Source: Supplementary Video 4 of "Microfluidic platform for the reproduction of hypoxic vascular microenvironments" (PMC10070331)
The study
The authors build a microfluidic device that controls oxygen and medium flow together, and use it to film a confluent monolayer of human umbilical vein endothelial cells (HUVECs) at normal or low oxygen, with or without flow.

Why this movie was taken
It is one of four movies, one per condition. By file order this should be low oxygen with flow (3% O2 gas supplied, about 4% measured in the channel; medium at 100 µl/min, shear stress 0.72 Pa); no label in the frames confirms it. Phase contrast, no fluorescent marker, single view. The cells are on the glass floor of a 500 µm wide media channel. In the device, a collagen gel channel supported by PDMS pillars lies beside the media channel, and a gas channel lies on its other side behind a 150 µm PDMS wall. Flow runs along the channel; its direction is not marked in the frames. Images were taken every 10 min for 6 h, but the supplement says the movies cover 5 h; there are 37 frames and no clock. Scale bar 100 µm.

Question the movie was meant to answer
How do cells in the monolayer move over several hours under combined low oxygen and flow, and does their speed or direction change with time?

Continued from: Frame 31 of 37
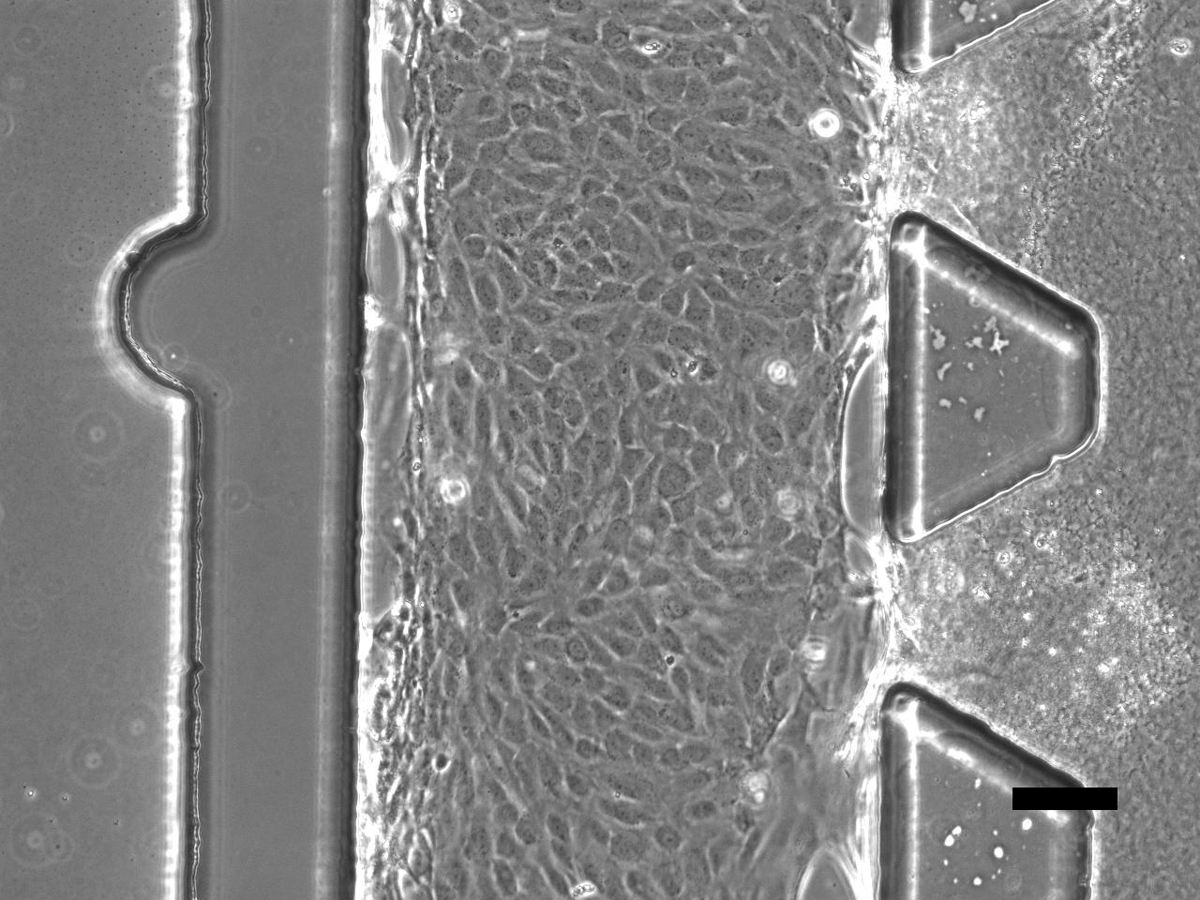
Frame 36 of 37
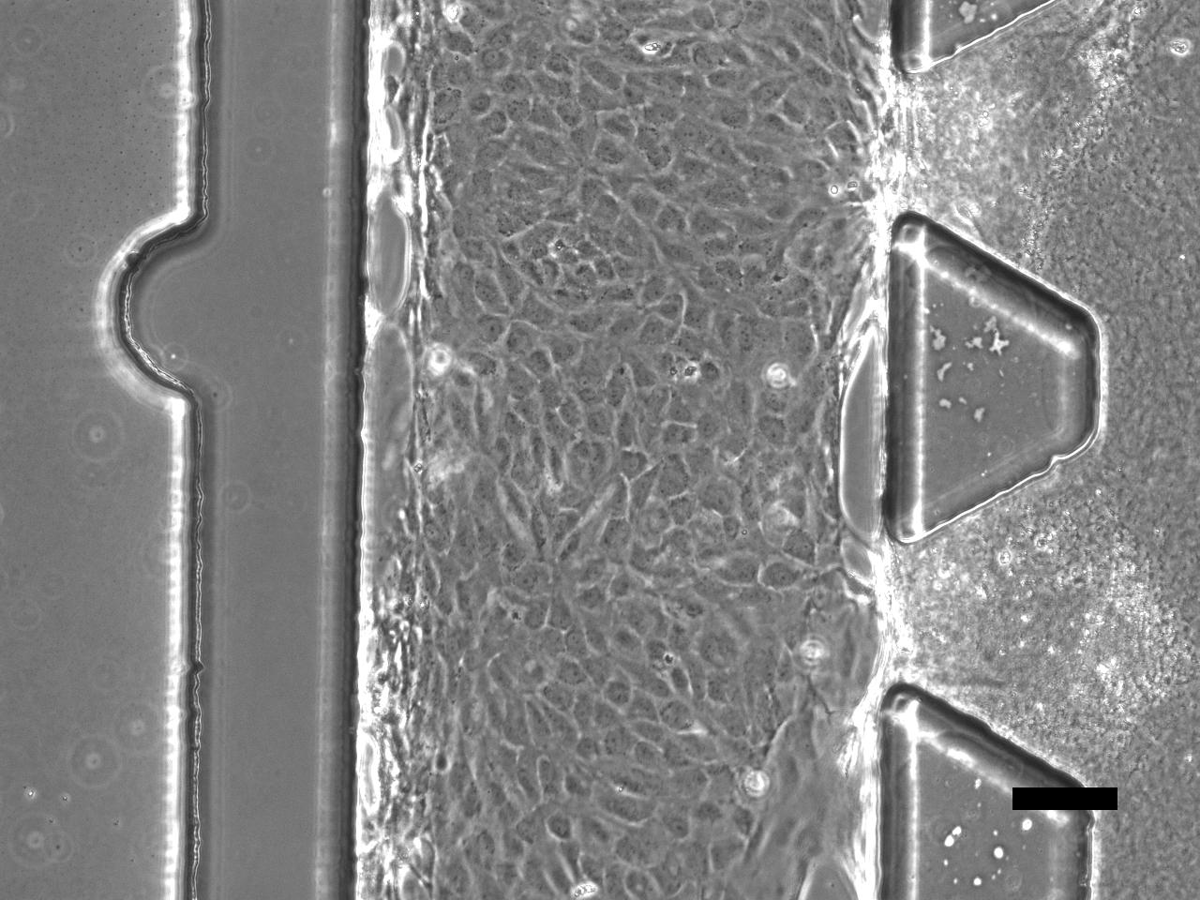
The endothelium keeps repairing its gas-channel side piecemeal. Granular cells creep up the lower end of the long middle space, and the uppermost space is narrowed and split into two small lenses, probably by cells or strands that have rejoined the wall. No large peel occurs, but a new narrow lens about 70 µm long appears in the re-covered lower stretch, the recently reopened upper lens stays open and enlarges, and much of the middle space and the gel-side spaces remain. Re-adhesion is only partly matching the losses.

Mid-channel, cells still trade shapes and neighbours, but slowly, at about 4 µm/h, and the drift along the channel is only about 1 µm/h, so the sheet has lost much of its early shared motion. The focus near the gas-channel side fades, while slender cells converge on a point roughly 60 µm away within about 30 min, so contraction centres seem to shift rather than stay fixed. Most other cells are polygonal, with no flow alignment.

The round cell near the gel side is gone within 20 min. Another, beside the retracted edge, brightens and then leaves in the last 10 min.

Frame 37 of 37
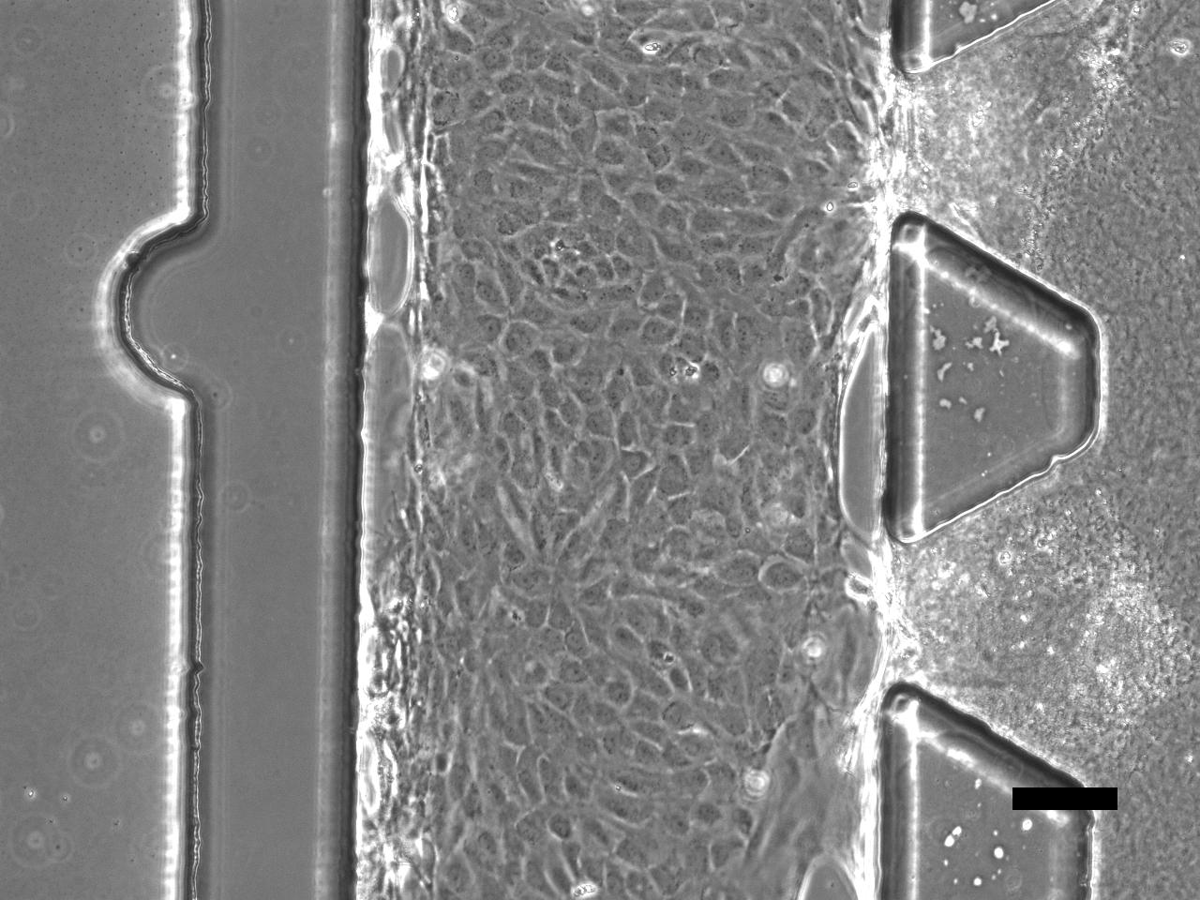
In the last 10 min the endothelium mostly holds its arrangement. Mid-channel cells stay joined and almost still, and slender cells still converge on the newer focus, so that contraction centre outlasts one interval. The gas-channel middle space and gel-side spaces remain open, leaving repair incomplete. The round cell beside the retracted edge creeps roughly 8 µm and others barely move, so they are tethered against the flow.

Across the movie, mid-channel cells move by local exchange and reshaping on top of a slow shared drift of about 13 µm in all, toward the upper end of the channel. Both fade: local movement falls from about 8 to 4 µm/h and the drift from about 4 to 1 µm/h. Settling of junctions and adhesions under flow would fit, as would recovery from the disturbance of starting the experiment. The most abrupt movements were edge peels, followed by slower, partial re-adhesion that sometimes failed again, which fits tension in a cohesive sheet exceeding its wall adhesion. Low oxygen, shear and wall geometry could each contribute. Six hours is probably too short for alignment, since HUVECs elsewhere needed about 12 h of flow even to elongate (PMC3689914), so its absence does not show that hypoxia blocks it.

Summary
HUVECs form a sheet in which junctions couple neighbours and adhesions hold the cells to floor and wall. Actomyosin tension, which I infer from shapes and do not measure, probably works against those adhesions. Times assume 10 min per frame; if the movie covers 5 h, they shrink by about a sixth and rates rise by about a fifth.

The mid-channel sheet stayed closed throughout while cells reshaped, exchanged places and drifted slowly together along the channel. Lens-shaped spaces already lay beside the complete gel-side pillar and the lower gas-channel wall at the start, so detachment was not wholly new. More opened along the gas-channel wall between 110 and 150 min. An abrupt peel followed at about 170 min, in two spaces together nearly 300 µm long, and another at about 230 min, about 220 µm long. From 250 to 300 min the lower edge re-covered its wall, while an upper lens that cells had crossed reopened within 10 min at about 300 min. Repair was still partial at 360 min. Flow alignment never appeared.

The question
Largely answered for this field. Mid-channel groups of cells moved at about 8 µm/h in the first 50 min and about 4 µm/h in the last hour, a steady slowing well above what fixed parts of the device show. Most shared a drift toward the upper end of the channel, about 4 µm/h at first and 1 µm/h at the end, or about 13 µm in all. In tracks followed for an hour, 91% headed that way in the first hour and 60% in the last, so direction became less shared rather than reversing. Single-cell persistence is not resolved, and the unmarked flow direction leaves upstream or downstream open.

In the paper's other movies, the other flow movie also slows, mainly after its first hour, while the two static movies slow little or not at all. The normal-oxygen static sheet also drifts at 2 to 4 µm/h, so drift alone is not evidence of flow. In other work static HUVEC sheets kept a nearly constant speed from 1 to 5 h at each oxygen level (PMC8475594). Slowing therefore seems to go with flow more than with oxygen, but one field per condition cannot prove it.

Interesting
1. The sheet peels in jumps and re-covers slowly, and some re-covered wall peels again (frames 16–37). Tension probably outgrows wall adhesion, then freed cells respread. Comparable gas-channel wall spaces open and close in the other flow movie but not clearly in the static ones, so shear may help. I am fairly confident of the sequence, less of the cause. Partial myosin inhibition or stronger wall coating should reduce peeling; confocal imaging would show whether the spaces are bare or covered by thin cells.

2. Slender cells converge on foci that dissolve and reappear elsewhere (frames 21, 26, 36–37); a looser fan near the gas-channel side is present from frame 1. These may be contraction centres or sites of cell extrusion. The convergence is clear, the mechanism uncertain. Live actin and VE-cadherin imaging with traction microscopy could tell these apart.

3. The collagen at the gel openings brightens steadily against the gel further away, from about 1.1 to 1.4–1.5 times its brightness, without clear steady invasion. Some of its granular look is rising image contrast, but the relative brightening is not. It is weaker in the other flow movie and absent at sampled openings in the static ones, so flow-driven deposition or gel deformation, perhaps with compaction by cells, is more likely than low oxygen alone. Confidence is modest. Collagen reflection imaging, with a cell-free gel under the same flow as control, would test it.

